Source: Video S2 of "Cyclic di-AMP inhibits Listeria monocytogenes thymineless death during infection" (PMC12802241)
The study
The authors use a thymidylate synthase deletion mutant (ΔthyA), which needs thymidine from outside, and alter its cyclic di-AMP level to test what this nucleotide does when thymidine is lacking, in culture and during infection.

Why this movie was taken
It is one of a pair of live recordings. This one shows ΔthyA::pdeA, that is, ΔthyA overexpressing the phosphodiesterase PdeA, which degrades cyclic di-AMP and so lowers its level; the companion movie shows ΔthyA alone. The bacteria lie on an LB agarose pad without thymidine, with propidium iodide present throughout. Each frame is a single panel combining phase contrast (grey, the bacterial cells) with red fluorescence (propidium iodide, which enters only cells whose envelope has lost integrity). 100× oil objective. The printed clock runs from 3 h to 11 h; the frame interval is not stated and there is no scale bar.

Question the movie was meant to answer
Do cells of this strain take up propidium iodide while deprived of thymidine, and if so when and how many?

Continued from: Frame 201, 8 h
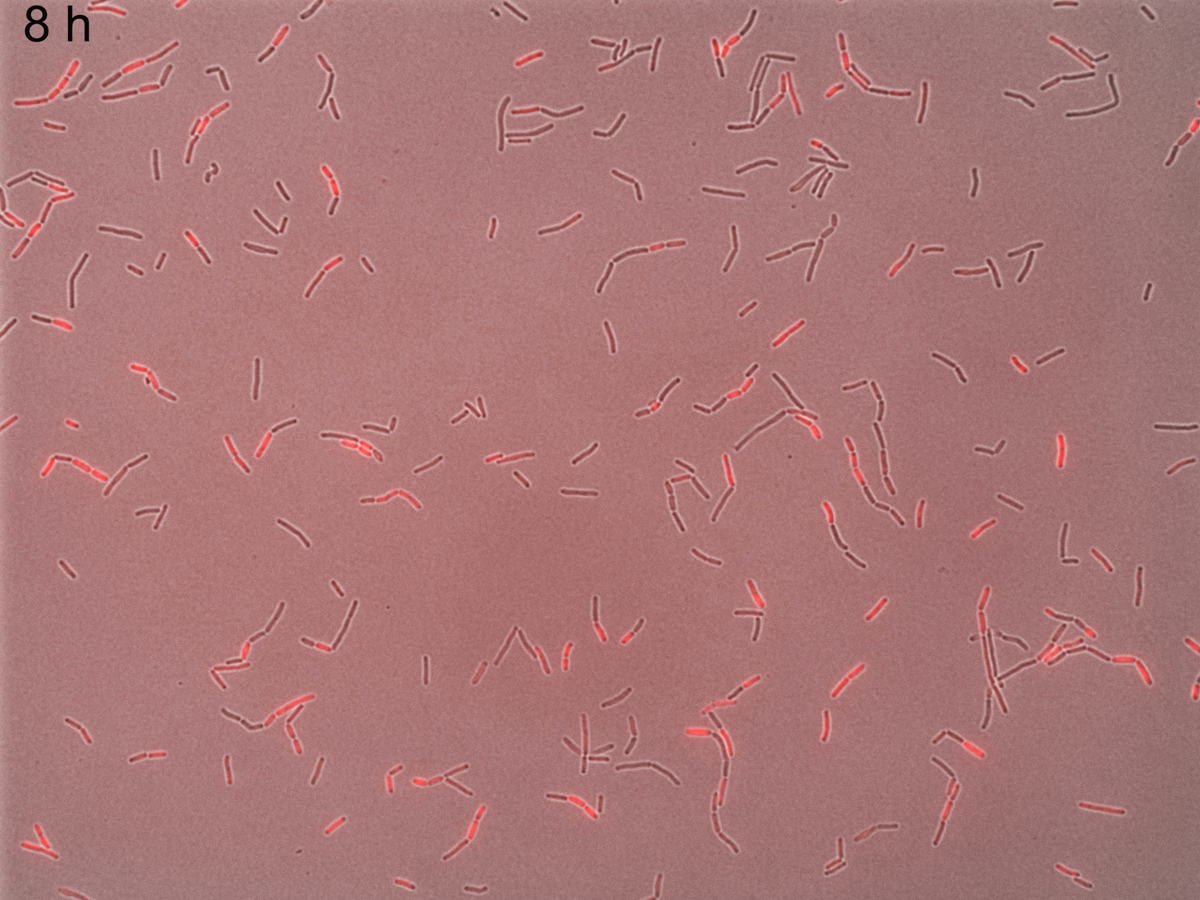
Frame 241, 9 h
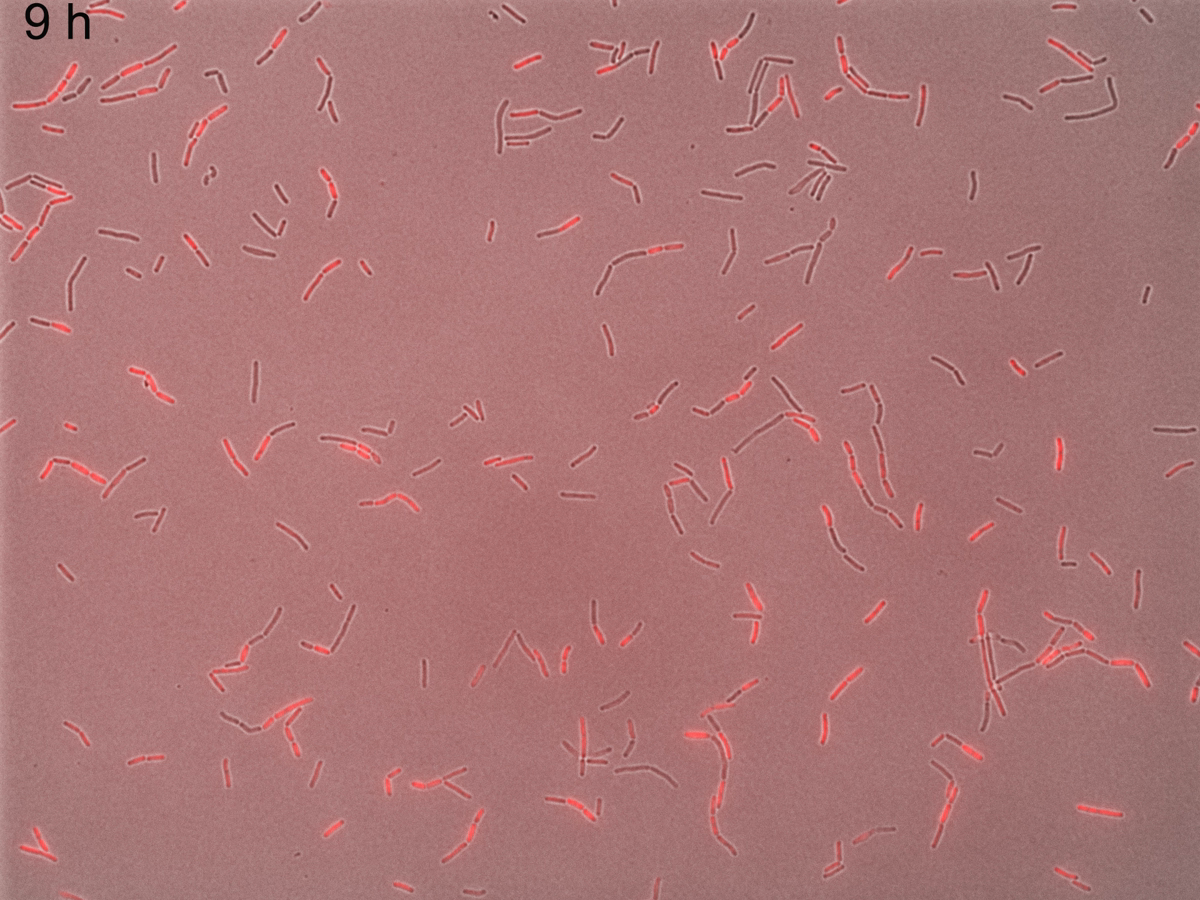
Starved cells keep losing envelope integrity, but the wave no longer doubles: roughly 50 more take up propidium iodide by 9 h, bringing the total to about 225, nearly two thirds of the population. The hourly number has halved from the previous interval, partly because fewer sealed cells remain; one interval cannot show a plateau. Sealed rods no longer lengthen and have shortened by about 1%, none divides, and newly stained ones stay intact.

Failure still respects cell boundaries. In one pair the longer cell has filled with dye while its short partner excludes it. In a six-cell chain whose first three cells were already stained, the far end cell is now clearly labelled, while the two cells between are at most faintly stained. Damage therefore need not pass from neighbour to neighbour, and each cell probably reaches its own threshold.

Many of the new cells enter only faintly, and nearly all those that were faint at 8 h have brightened. The membrane probably becomes partly leaky and fills slowly, rather than tearing open at once.

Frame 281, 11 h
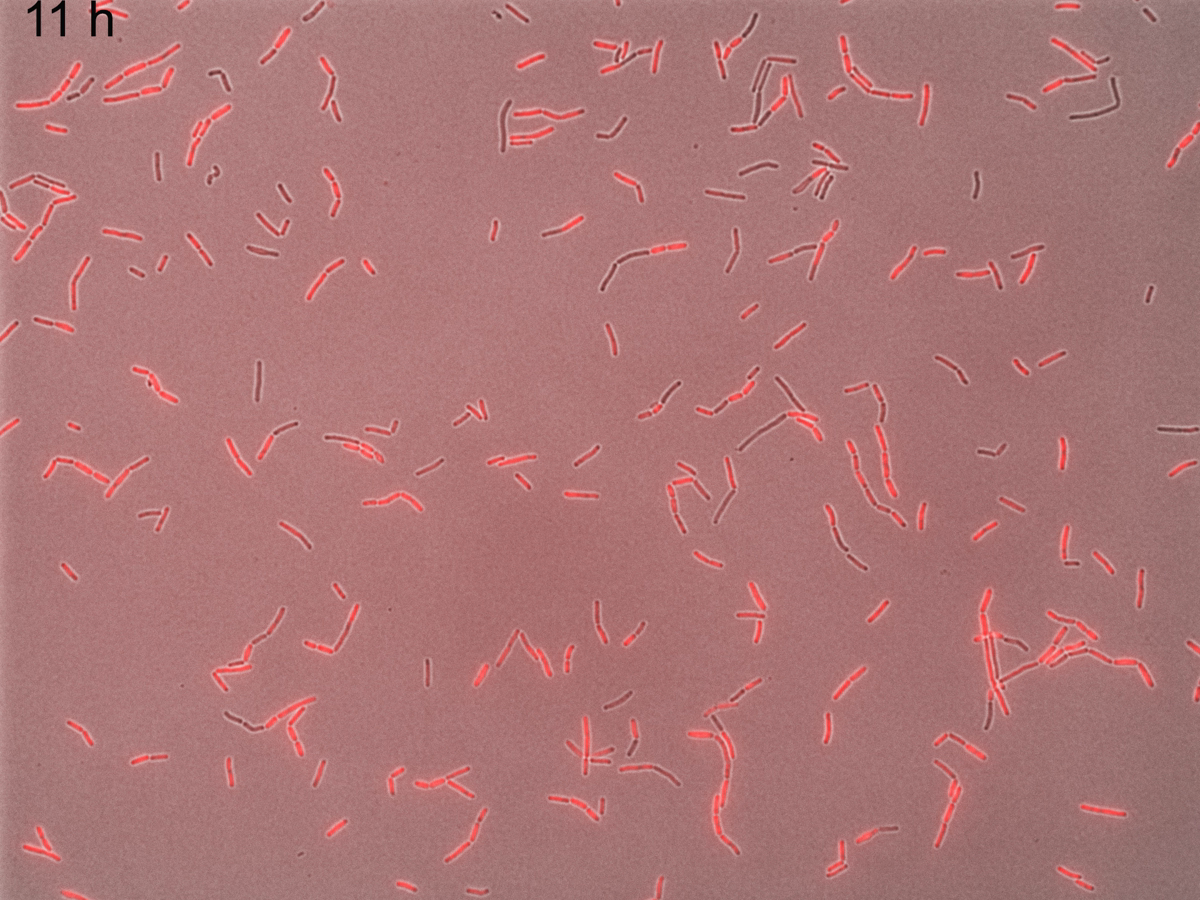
Loss of envelope integrity now reaches nearly nine tenths of the population: roughly 80 more cells take up dye, for a total of about 300 of 350. Two hours have passed, so this is about 40 per hour, close to the previous rate but drawn from a much smaller sealed pool, so the remaining cells are failing at a higher rate than before. In ΔthyA alone at 11 h fewer than a tenth are clearly labelled.

In two long neighbouring chains, staining now covers most cells, yet in a third nearby only the end cell is strongly stained and its partners take up little or no dye. Shared history may synchronise sisters, but variation persists. Stained rods keep the shortened, intact outline they had, consistent with a leaky membrane inside a wall that still holds. The few dark holdouts have themselves shortened by about 4% since 8 h, which may mean that some are losing turgor, though ΔthyA alone shortens by about 3% over the same time.

Every cell that was faint at 9 h has brightened and none of the bright ones has faded, supporting gradual filling with little loss of nucleic acid. Holdouts are still sealed, though not necessarily viable.

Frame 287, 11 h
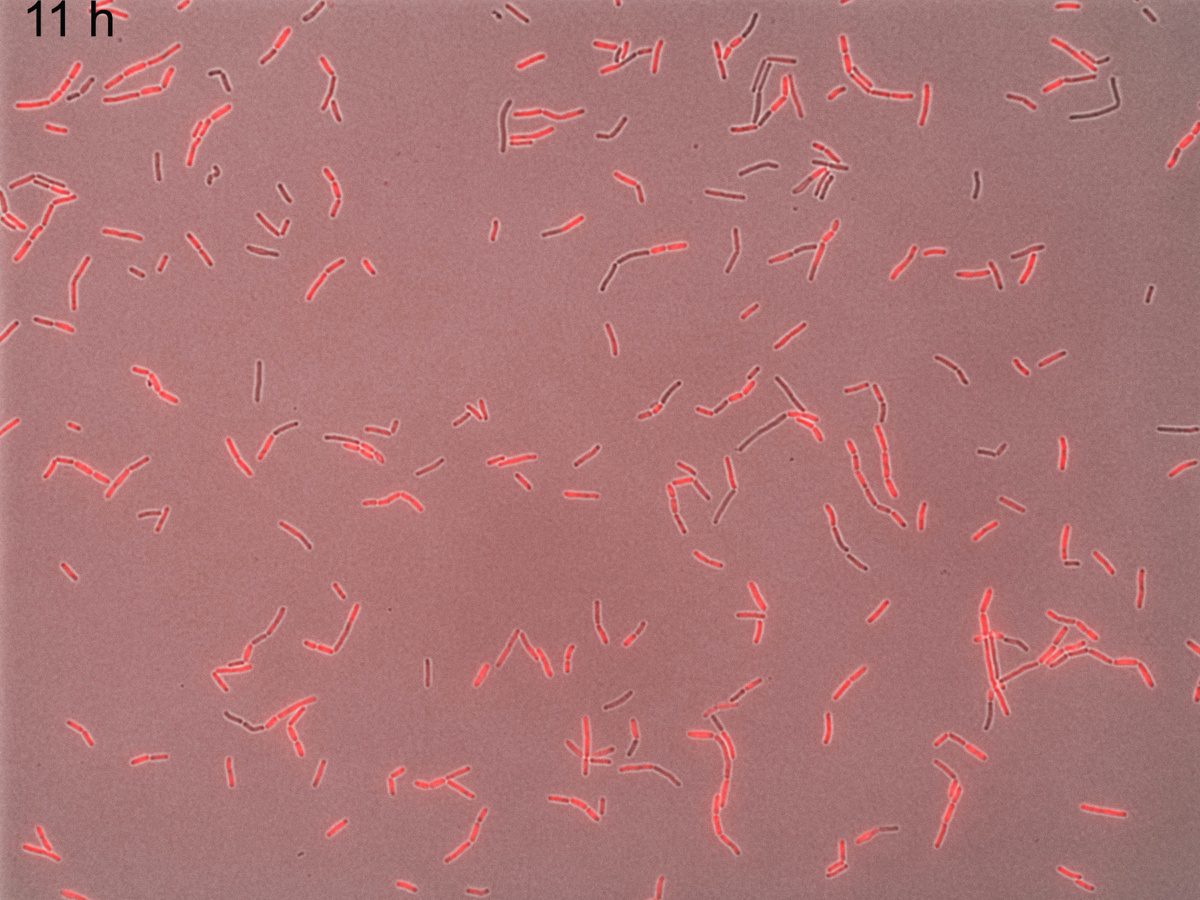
The starved population shows no biological change here: the same cells, about 300, hold propidium iodide, the dark holdouts still exclude it, and no rod lengthens, divides or lyses. The clock still reads 11 h, so this is probably the same time point held on screen. It does not show that envelope failure has reached a plateau.

The record therefore ends with failure nearly complete. Without thymidine, this strain lost integrity only sporadically up to 4 h, faster from about 5 h, in half the cells by 8 h and in nearly nine tenths by 11 h, largely as intact rods that shortened by about a tenth. The shortening indicates lost turgor; DNA damage is not measured here. The totals remain approximate, because faintly stained cells are hard to separate from the diffuse background fluorescence.

ΔthyA alone, filmed over the same hours, has no clearly labelled cells at 3 h and fewer than a tenth at 11 h. Lowering cyclic di-AMP therefore goes with much earlier and wider envelope failure in starved cells. That fits the excess turgor and fragility of other bacteria lacking it (PMC8092236), although a single field of each strain cannot prove the mechanism.

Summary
Without ThyA, these Listeria depend on imported thymidine to make dTMP and replicate DNA, and the pad supplies none. Excess PdeA should also lower cyclic di-AMP, which in Listeria restrains potassium and osmolyte uptake (PMC8549634). Propidium iodide reports when each envelope fails.

At 3 h nearly all of about 350 cells excluded the dye, with about eight labelled. Two more failed by 4 h. Loss then accelerated to roughly 24 labelled cells at 5 h, 30 at 6 h, 70 at 7 h, 170 at 8 h, 225 at 9 h and 300 at 11 h, nearly nine tenths.

Sealed rods lengthened by about 3% by 5 to 6 h, a few by a third, and none clearly divided. As cells failed they shortened by about 10 to 15% and stayed rods. This suggests that turgor was lost through a leaky membrane while the wall recoiled and held. One cell already lysed at 3 h was an exception. The delay before the main wave fits damage accumulating during starvation, as in thymineless death elsewhere, but replication, DNA damage and cyclic di-AMP were not visible here.

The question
Yes, cells of this strain take up propidium iodide while deprived of thymidine. Uptake is rare at 3 and 4 h, evident from 5 h, steepest between 7 and 8 h, and present in nearly nine tenths of cells at 11 h. Each time is known only to within an interval of one to two hours, because the movie holds just eight time points (3 to 9 h and 11 h), and faint cells make counts approximate. Uptake had not visibly levelled off. Sealed cells are not necessarily viable.

ΔthyA alone, in the companion movie, has no clearly labelled cells at 3 h, one of about 300 at 6 h, about four at 8 h and fewer than a tenth at 11 h. Lowering cyclic di-AMP is thus associated with far earlier and wider failure. Each strain is seen in one field, and neither movie has a thymidine-fed control, so they do not show whether PdeA overexpression would breach fed cells too.

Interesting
1. Many rods shorten before they admit the dye. Of unlabelled rods that had lost over 5% of their length by 7 h, about 40% were labelled an hour later, against 15% of the rest. Small leaks or solute release may deflate the cell before the dye can pass. The order is fairly clear, the cause is not. Imaging every few minutes with a potassium or membrane-potential reporter, and with added osmolyte outside, would test whether excess turgor breaks the membrane.

2. Neighbours in chains fail closer in time than chance: 26% of touching pairs became labelled in the same interval, against 21% after local shuffling, and their average time difference was also smaller (p about 0.004). The effect is modest, and many attached partners stay sealed for hours. Sisters may inherit similar damage or replication state, or share an incomplete septum. Lineage tracking from before starvation and a membrane stain would separate these.

3. Cells labelled at 7 h were paler at 6 h than their local neighbours, but the difference was small and focus varies across the field. Cytoplasm may be lost before the dye enters. Quantitative phase imaging with a cytoplasmic fluorescent protein would show the order of events.

4. Few cells filament, although thymine-starved cells of other bacteria can. ΔthyA alone lengthens by about 8% and keeps most of that length, so low cyclic di-AMP does not explain the weak growth; a stress response or the pad may. Length tracking with and without thymidine, plus labelling of new wall with fluorescent D-amino acids, would test this.

